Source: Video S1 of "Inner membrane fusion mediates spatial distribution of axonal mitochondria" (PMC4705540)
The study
The authors film mitochondria in single motor neuron axons within the segmental nerves of dissected third-instar Drosophila larvae. They track the movement, size and shape of each mitochondrion by computational image analysis, and ask how local mitochondrial behaviour relates to distribution along the axon.

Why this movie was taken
It is an example from the time-lapse set used to follow individual mitochondria and their encounters. The genotype is not given in the movie legend; it is most likely control (SG26-Gal4 driving UAS-mito-GFP). Mito-GFP labels mitochondria (white on black); the rest of the axon is not labelled. Single panel, widefield fluorescence, 100x oil objective, 30 frames per minute (2 s apart). The printed number is time in seconds, from 1898 to 2400, part of a 40 min recording. Scale bar 5 µm. The side towards the cell body is not marked. Mitochondria can overlap in the image when they simply pass each other.

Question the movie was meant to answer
How do individual mitochondria in this stretch of axon move, and what happens to their number, size and shape when they meet?

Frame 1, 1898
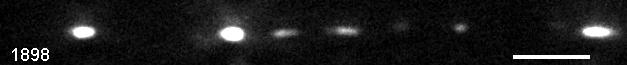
A motor neuron axon has to supply ATP and calcium buffering far from its cell body, and it does so with discrete mitochondria strung along a narrow cable inside the segmental nerve. Work in other fly axons shows that kinesin-1, coupled through Milton and Miro, carries mitochondria outward along microtubules, dynein brings them back, and many sit stationary for long periods. Mitochondria that meet may slide past each other, dock briefly, or fuse through Marf and Opa1, while Drp1 drives fission. The movie probes which of these outcomes follows an encounter; real fusion should leave one organelle that stays together and carries the combined matrix signal.

At this moment about 40 µm of axon holds three bright, compact mitochondria, roughly 1.5–2 µm long and widely spaced, with dimmer ones between the middle and last of them: two slender rods, a small dot and one or two barely visible bodies. Mito-GFP marks the matrix, so the bright ones probably hold more matrix or reporter, or are several packed together, although the dim ones could simply lie out of focus. The close-up resolves no internal boundary in the middle bright body, but its signal is saturated, so it could be one mitochondrion or a tight cluster. A single frame cannot say which are moving.

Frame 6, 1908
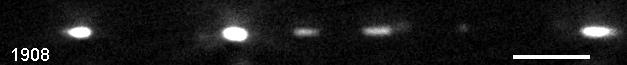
Motors are now driving traffic both ways along this stretch, and it produces an encounter. The two slender mitochondria travel toward the far bright one at roughly 0.13 and 0.2 µm/s. The small dot from the first note gives off a fast particle, which runs the other way at about 1 µm/s, crosses a faint mitochondrion without stopping and reaches the leading rod by 1906. A dimmer body stays where the dot was, so the dot was either two overlapping mitochondria or one that divided.

The opposite headings suggest kinesin-1 on one side and dynein on the other, though the frames cannot assign them. By 1908 the leading rod is slightly longer and still advancing, with the particle no longer distinct. That fits docking or early fusion, but also overlap during passing.

The large mitochondria barely shift, so they are probably anchored or stalled. The first one briefly shows a thin extension, either a matrix tubule or a small neighbour sliding past.

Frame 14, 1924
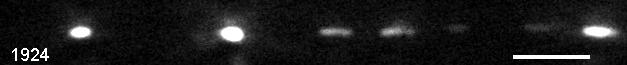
Motors on this stretch are exchanging small mitochondria between the larger ones, and the clearest encounter ends in passing rather than fusion. A faint mitochondrion pulls ahead of the leading rod at about 0.3 µm/s, while a dot approaches at about 0.2 µm/s. They merge into one spot around 1916–1918, then reappear on opposite sides by 1922. Each keeps roughly its own speed, so they were probably on separate microtubule tracks. The leading rod's length at 1908 was therefore at least partly overlap.

The extension on the first bright mitochondrion proves to be a separate small one, which leaves the field at 0.5–0.6 µm/s. A dim body likewise emerges from the far bright one, then slows. The bright ones stay put without obvious shrinkage, which favours passing, though budding by fission remains possible.

By 1922 a dot also sits behind the leading rod, perhaps the earlier fast particle resuming after a pause. At 1924 the trailing rod is longer, consistent with that dot reaching it; whether they fuse is unresolved.

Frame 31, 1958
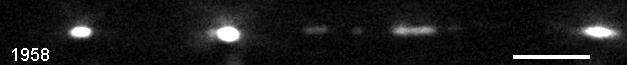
Motors have now closed the gap between the two slender mitochondria. The leading rod nearly stalls after 1930, at the place where the very dim body crossed by the fast particle lies, while the trailing one keeps advancing at about 0.12 µm/s and reaches it by about 1950. By 1958 they form a continuous body about 3 µm long, some 0.6 µm less than their summed lengths, and it advances as a unit with two matrix peaks still visible. This could be end-to-end docking or fusion through Marf and Opa1; only continued co-movement and shared matrix signal would favour fusion.

Passing explains the other encounters better. A dot leaves behind the trailing rod, which shortens, so that rod's length at 1924 was probably overlap too. The dot heads for the middle bright mitochondrion and is lost against it by 1946; docking and passing both remain possible. Farther along, two faint mitochondria converge near 1936 and separate. One then probably runs back at 0.8–0.9 µm/s past both rods and emerges behind them by 1958, slowing. A dot between it and the joined pair has no clear origin.

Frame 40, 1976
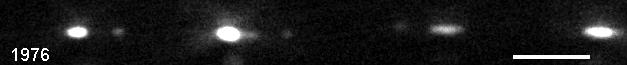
Transport here keeps alternating between runs and pauses, and the joined pair advances about 2 µm toward the far bright mitochondrion without separating into its two original rods. Its rear travels farther than its front, so its length falls from about 3.0 to 2.4 µm and its two matrix peaks merge into one by 1970. As it moves off, it uncovers a very dim body that stays put. This lies where a dim stationary mitochondrion was visible from 1898, so it was probably hidden under the rods and is not a piece shed by fission. The shortening fits one rod sliding over the other, or a fused organelle contracting. Fusion remains unproven.

The faint mitochondrion just ahead of the pair at 1958 passes it, emerges behind by 1968 and runs at about 1.1 µm/s until it reaches a slower dot at 1974; afterwards only one dot is distinct. At the middle bright mitochondrion, a dot emerges on the far flank, probably the one lost there by 1946, which favours passing after a pause. It peaks near 0.8 µm/s, then stalls short of the first bright one. The first faint runner arrives at about 0.8 µm/s and remains partly visible at the near flank, suggesting docking or a stall.

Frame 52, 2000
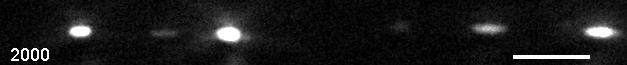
The joined pair shows that its two ends can be driven separately. The front surges about 1.1 µm by 1980, stretching the pair from 2.2 to roughly 3 µm with a shallow dip in matrix signal mid-length. The front then stalls while the rear catches up, and from 1992 the compact body advances as a unit at about 0.15 µm/s. Regaining its length makes shedding by fission an unlikely cause of the earlier shortening. The dip fits two tethered rods telescoping over each other, but a fused mitochondrion could also stretch and thin under uneven motor pull. The dim body behind stays put, probably anchored.

Elsewhere, encounters resolve as passing. The dot crosses the first bright mitochondrion at about 0.5 µm/s and leaves the field. The faint runner disappears from the middle one's near flank, and a similar elongated body emerges beyond it, moving in bursts; this was probably a pause, not fusion. The trailing dot stalls until 1992, then resumes and probably reaches that flank by 2000.

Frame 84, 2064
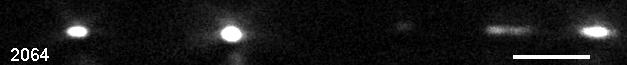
The joined pair looks less like a settled single mitochondrion and more like two tethered ones sliding over each other. Around 2010 its matrix signal is concentrated at the centre with fainter ends, as two overlapping rods would give. By 2022 the halves lie slightly offset sideways, and from about 2030 to 2042 they are two lobes up to 1.6 µm apart, with the signal between often near half that of the dimmer lobe. Blur means a thin matrix bridge can be neither seen nor excluded.

The lobes then collapse by 2048–2050 into one compact, brighter body about 1.8 µm long while the total signal holds. By 2054 it has stretched rearward into an even rod nearly 3 µm long, set back roughly 1 µm. Full overlap of two rods, or one fused matrix contracting and stretching, could both do this. The other mitochondria barely shift, so this is not axon movement; a change in the balance of opposing motors probably explains it. By 2064 the pair advances again and two peaks return, so the even signal does not yet prove fusion.

The faint runner crosses the first bright mitochondrion and leaves at roughly its original length, which again favours passing. The dot at the middle one has not visibly re-emerged; docking, fusion or concealment by saturation remain possible.

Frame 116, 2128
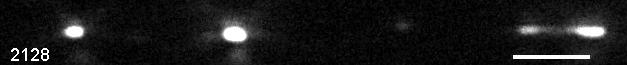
The advancing pair now reaches the far bright mitochondrion, setting up a three-way encounter. Its two parts travel together at about 0.1 µm/s until roughly 2086, keeping a length of 3–3.5 µm, and the front makes contact by about 2096. By 2106 the pair has lost its even look: a compact rear lobe holds about two-thirds of the matrix signal, up from half, and a faint stretch runs from it to the bright one. The signal outside the bright body does not fall, so the leading rod has not vanished into its glow. It probably drew back over the trailing rod, leaving a dim tail in contact. A fused organelle stretched thin, with its matrix gathered at the rear, would look similar.

The rear lobe moves back about 1.4 µm between 2102 and 2110, then creeps forward and jumps about 0.7 µm by 2128, a reversal that suggests opposing motors or an elastic link. Matrix GFP spreads through a continuous matrix within about 2 s in cultured cells (PMC3981180), so the persistently dim link gives no support for full fusion with the bright mitochondrion, although a narrow tubule could also look dim.

A very faint mitochondrion leaves the first bright one about 2114 and creeps toward the middle one at about 0.2 µm/s. The large ones barely shift, so they remain probably anchored.

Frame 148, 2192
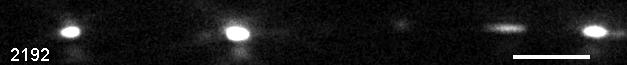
The encounter with the far bright mitochondrion ends in separation, and what withdraws is probably the whole pair. Until about 2180 the contact is a tug-of-war: the rear lobe shifts back and forth by about 1 µm, and the link fills to nearly even brightness at 2138, then dims again as the lobe becomes more compact. By 2182 the link has broken up, leaving a slender rod about 2.7 µm long. It waits some 6 s, then retreats at about 0.35 µm/s, with roughly 3.5 µm of dark axon behind it by 2192. The likely cause is a switch in the dominant motor, or release of a tether.

The rod's matrix signal is within about 10% of the whole pair's before and during contact, and well above that of either original rod, so little was left behind. It also shows one smooth peak instead of two, which fits fusion or tight overlap; this signal cannot separate them.

Meanwhile the far bright body lengthens on its outer side by 2160, and a dim process extends beyond it by 2192. Its visible part carries only about a tenth of the pair's signal, so it is probably another small mitochondrion sliding past rather than one of the rods. Brief fusion with the bright one followed by fission remains possible.

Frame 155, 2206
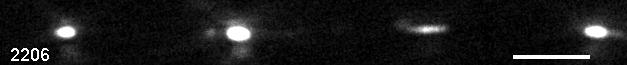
A single motor set now dominates the retreating rod and carries it about 5 µm back toward the middle bright mitochondrion, averaging 0.36 µm/s. The run is saltatory: near 0.9 µm/s until 2194, 0.1–0.3 µm/s until 2202, then a second burst of about 0.7 µm/s by 2204. Motors probably re-engage after brief stalls or opposing pull.

The rod stays about 2.7 µm long with essentially one smooth matrix peak throughout, without the earlier telescoping or central gap. Two loosely tethered rods should slide under such bursts, so this rigidity favours a fused organelle or a tightly bound pair. Fluorescence that never distinguished the two matrices cannot decide between these.

By 2204 the rod reaches the anchored dim body, which at 2206 still lies slightly to one side of its front; this is overlap or docking, not shown fusion. The dim process beyond the far bright mitochondrion persists. A dot also becomes distinct on the middle mitochondrion's outer flank at 2204, possibly the one lost there around 2000.

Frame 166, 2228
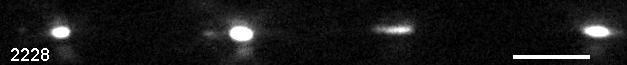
The sustained retreat gives way to a contest between motors on the rod, around the place where it meets the anchored dim body. The rod slides over that body at about 0.3 µm/s, slows by 2214, backs up about 1 µm within 2 s by 2216, then resumes, reaching about 0.2 µm/s by 2228. Its net gain is only about 2.2 µm. Opposing motors probably engage briefly, although a transient link to the dim body could also pull it back.

The dim body's haze stays in place beside the rod, and the rod keeps its length near 2.8 µm. Nothing is visibly carried along, so this looks like sliding past rather than fusion; the rod's extra brightness here is probably overlap plus a focus change.

Two very faint mitochondria creep from the middle mitochondrion toward the rod at about 0.1 µm/s, and the nearer reaches its front by about 2228, so slow traffic opposes the rod. The dot on the middle one's outer flank only jitters, so it is stalled or loosely tethered. The dim process beyond the far bright mitochondrion is fainter by 2228, perhaps from drawing in or losing focus. Another very faint mitochondrion enters beyond the first bright one and approaches it at roughly 0.3 µm/s.

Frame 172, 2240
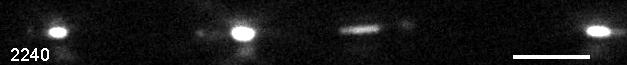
The rod breaks free of the contest beside the dim body and makes another short run toward the middle bright mitochondrion, then stalls. It creeps until 2230, covers about 2 µm by 2234 at roughly 0.5 µm/s, and hardly moves afterwards, stopping about 5.5 µm short of that mitochondrion. One motor set probably won briefly, then detached, met opposing force or engaged an anchor; Syntaphilin-type docking known from mammalian axons cannot be tested here.

As the rod leaves, it uncovers the dim body where it was anchored, and a dark gap opens to about 1.5 µm. The rod keeps its length near 2.7 µm, so this encounter ends as passing, without visible fusion or a lasting tether. Its matrix signal, stronger toward the rear at first, looks more even by 2240, perhaps through matrix rearrangement or tilting through focus.

The dot on the middle mitochondrion's outer flank edges away by about 0.6 µm after 2236, possibly beginning a run. The very faint mitochondrion slows and stalls before reaching the first bright one. The dim process beyond the far one is clear again by 2230, so its fading at 2228 was probably focus, not drawing in.

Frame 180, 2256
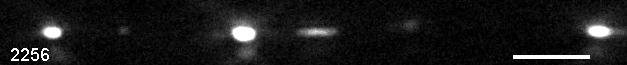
Both the rod and the dot on the middle mitochondrion's outer flank are now driven the same way, toward the first bright mitochondrion, but only the dot runs steadily. The dot lingers until about 2246, then speeds up from roughly 0.35 to 0.7 µm/s and covers nearly 5 µm in all. Its separation confirms that a small mitochondrion can stall beside the middle one and leave without a lasting connection, probably once enough motors engage or a tether lets go.

The rod resumes at about 0.25 µm/s, slips back 0.4 µm between 2248 and 2250, advances again and nearly stops by 2256, about 2.6 µm short of the middle mitochondrion. Its steady length near 2.7 µm suggests opposing motors pulling a single cohesive body.

From 2246 very faint signal appears between the rod and the dim body. It is probably one of the very faint mitochondria that reached the rod's front by about 2230, now past it and moving the other way. The first bright mitochondrion creeps about 0.35 µm outward, so it is not rigidly anchored; the very faint one beside it is lost against it by 2254.

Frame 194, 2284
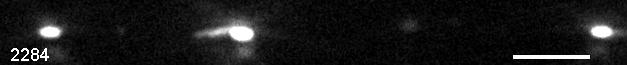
The rod now meets the middle bright mitochondrion and most likely slides across it, because matrix signal leaves one flank and then appears on the other. After a burst near 0.55 µm/s it makes contact by 2266, and its rear almost stalls until 2270, as expected if drag or opposing motors resist it, then goes in by 2274. By 2284 a process about 2.3 µm long extends from the opposite flank, its tip still advancing at about 0.2 µm/s. Entry and exit are offset to opposite sides, suggesting a track that runs obliquely over the larger mitochondrion. Since the process is nearly rod length but not yet free, fusion or a pulled-out tubule remains possible.

The dot slows to about 0.2 µm/s and is lost against the first bright mitochondrion by 2274. A very faint body comes the other way at about 0.27 µm/s with a pause, probably the one lost there at 2254, passing the dot. Another barely visible one seems to creep beyond the dim body, perhaps the opposite runner.

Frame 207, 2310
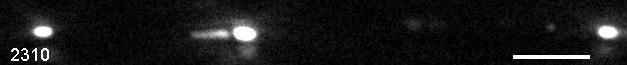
The rod breaks clear of the middle bright mitochondrion, so this encounter also ends as passing. Motors carry it out at about 0.2 µm/s, and by 2290 a dark gap separates a rod still about 2.6 µm long; a pulled-out tubule or lasting fusion is now unlikely. The rod then stalls, and between 2298 and 2302 it slips back about 0.5 µm and stays near that flank. Opposing motors or a loose tether could do this. A very faint body coming the other way is lost near the rod's tip about then, so a collision is possible.

Two dots repeat the passing pattern. The one lost at the first bright mitochondrion emerges beyond it by 2298 and leaves the field. Another, probably arriving from beyond the far one, appears on its inner flank by 2296–2298, runs at about 0.7 µm/s and stalls after 2300.

The first bright mitochondrion creeps 0.5 µm outward while the other large ones shift slightly the opposite way, so its movement is not simply axon drift.

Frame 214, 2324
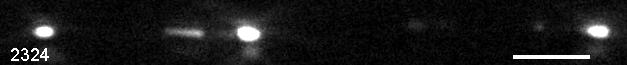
The rod near the middle bright mitochondrion leaves that flank only after a last pull backward. It slips back about 0.6 µm until its rear touches the bright body at 2318. It then reverses and runs toward the first bright mitochondrion at roughly 0.5 µm/s, opening a wide gap by 2324. It stays about 2.5 µm long, so this contact too ends without visible fusion, probably as the opposing motor lets go. Faint signal trails in the gap, probably the very faint body lost at the rod's tip around 2300, now past it; a thin tether is less likely but possible.

The far bright mitochondrion is not rigidly anchored either. Between 2314 and 2318 it lengthens from about 1.3 to 1.7 µm, mostly inward, then its outer end follows, for a net shift of some 0.65 µm. Motors may be pulling its inner end first, although dim signal lost from its outer flank could be a small mitochondrion sliding in. The others shift slightly the opposite way, arguing against uniform axon drift.

The inner dot resumes, gains about 0.9 µm by 2318, then stalls.

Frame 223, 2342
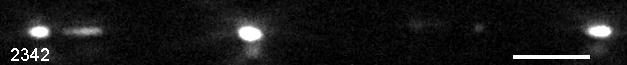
A single motor set dominates the rod again and carries it about 6.6 µm toward the first bright mitochondrion, in the same run-and-pause pattern. The rod travels at about 0.5 µm/s until 2334, nearly stalls until 2338, then resumes at about 0.3 µm/s, ending less than 1 µm from that mitochondrion. Its length holds near 2.6 µm and it does not slip back visibly, so opposing pull was probably weak, with the stall reflecting brief motor detachment or drag. The faint signal that trailed it stays near the middle mitochondrion's flank, which makes a tether even less likely.

The small dot moves in sharper steps toward the dim body: about 1.4 µm between 2326 and 2330, a stall, then 2 µm within 2 s by 2338, before slowing again. The far bright mitochondrion lengthens outward by about 0.3 µm around 2334, then mostly shortens again, so this could be uneven pulling or a small neighbour overlapping it. No fusion is visible.

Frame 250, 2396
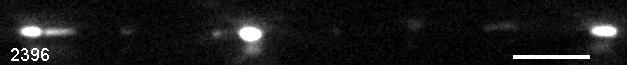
The rod now meets the first bright mitochondrion, and the encounter proceeds by repeated touch and release rather than prompt fusion. It makes contact by about 2356–2362, separates slightly by 2366, and touches again by 2372–2376. It then backs away some 1.4 µm by 2380, opening a gap of about 1 µm, and is back in contact by 2384. Meanwhile the bright one moves some 0.8 µm outward between 2350 and 2378, so both organelles are probably moved independently by motors. When pressed together, the rod's visible length falls to about 2.3 µm, probably as its front slides over the bright body; docking or early fusion remains possible.

A slender faint mitochondrion, about 2 µm long, emerges from the far bright one's inner flank and separates by 2378, then slows to about 0.1 µm/s. The far one does not shrink, which favours passing over budding.

The dot passes the dim body at about 0.6 µm/s and is lost near the middle mitochondrion by 2370; the dot beyond that flank at 2396 may be it. The other dot emerges behind the rod at about 2390. It is probably a small mitochondrion that came from beyond the first bright one at 2372–2374 and passed both bodies.

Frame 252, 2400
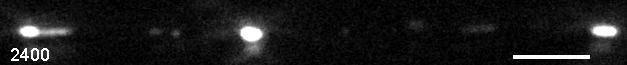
Opposing motors still drive two-way traffic as the recording ends, with the last encounters unresolved. The two dots between the first and middle bright mitochondria run toward each other. The one beside the middle mitochondrion leaves at about 0.65 µm/s; its heading and speed make it probably the dot lost there by 2370, now released after a pause. The other, which emerged behind the rod, comes inward at 0.4–0.5 µm/s. They are still about 1.3 µm apart at 2400, so passing or docking is not shown.

The rod's contact with the first bright mitochondrion loosens at 2398, when the matrix signal dips between them, then closes again by 2400 as the rod moves up. That flexible junction suggests separate organelles touching or overlapping and gives no support for fusion, although a thin matrix link cannot be excluded.

The slender faint mitochondrion resumes at about 0.35 µm/s toward the anchored dim body, which stays put. Throughout this movie, most resolved encounters ended as passing. The one strong candidate for lasting fusion is the joining of the two slender rods, whose probable product is the rod now at the first bright mitochondrion.

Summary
A motor axon supplies distant regions by combining long-resident mitochondria with small ones that motors shuttle between them. Here three bright mitochondria and one dim body, present from the start, stayed largely in place, while rods and dots ran both ways at about 0.1–1 µm/s with stalls and reversals. Two slender rods, separate at 1898, met by about 1950 and advanced together, telescoping, showing two lobes at 2030–2042, collapsing to one compact body near 2050 and stretching out again. They contacted the far bright mitochondrion by 2096, in a tug-of-war that ended with a single rod of about 2.7 µm retreating by 2192. That rod then travelled some 30 µm back, slid past the dim body (2206–2240), crossed the middle bright mitochondrion (2264–2290) and repeatedly touched and released the first one from about 2356 to 2400. Kinesin-1 and dynein probably drive the two directions, known from other fly work, but the unmarked cell-body side prevents assigning them.

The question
The movie answers this partly. Movement is clear: bidirectional, saltatory and different for each mitochondrion. Runs toward the first bright mitochondrion often reached 0.5–1 µm/s, while those toward the far one were mostly 0.1–0.3 µm/s. Most resolved encounters are passings, in which objects merge in the image and then separate with number, length and speed little changed; 1916–1922 and 2264–2290 show this best. The exception is the two rods. Two objects became one apparent body, and the rod that left the far bright mitochondrion carried within about 10% of the pair's matrix signal, well above either rod alone, so the pair was probably not split. From 2182 it was cohesive, with essentially one smooth peak and a steady length until it met other bodies. This is a strong fusion candidate, and the supplement lists this movie as an example of fusion between two moving mitochondria. The lobes at 2030–2042 and the two peaks until the 2090s argue that, if fusion occurred, a settled single body came minutes after first contact. Its length of about 2.7 µm falls short of the rods' sum, so tight overlap is not excluded without separately marked matrices. No fission is established, and saturation hides size changes in the bright mitochondria.

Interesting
First, the first bright mitochondrion moved nearly 5 µm away from the middle one, most of it after about 2150 (roughly 0.016 µm/s), while the middle one, the dim body and the far one kept nearly constant spacing. A "stationary" mitochondrion may start to creep through brief motor steps or with slowly moving cytoskeleton. I am confident of the displacement, not its cause; a bleached tubulin stripe nearby would distinguish these.

Second, the paired rods telescoped and separated into lobes before behaving as one body. Tethering may precede matrix fusion by minutes; in cultured cells, touching mitochondria can share membrane potential without exchanging matrix protein (PMC3981180). Confidence is moderate for the order, low for the mechanism; photoactivating matrix GFP in one rod, with and without Marf knockdown, would test content mixing.

Third, small mitochondria often stalled beside the bright ones, and the pair reversed after contacting one. Large mitochondria might crowd tracks or bias motor choice. Confidence is low to moderate; pause and reversal rates at these sites could be compared with randomly chosen axon positions, with microtubules co-imaged.

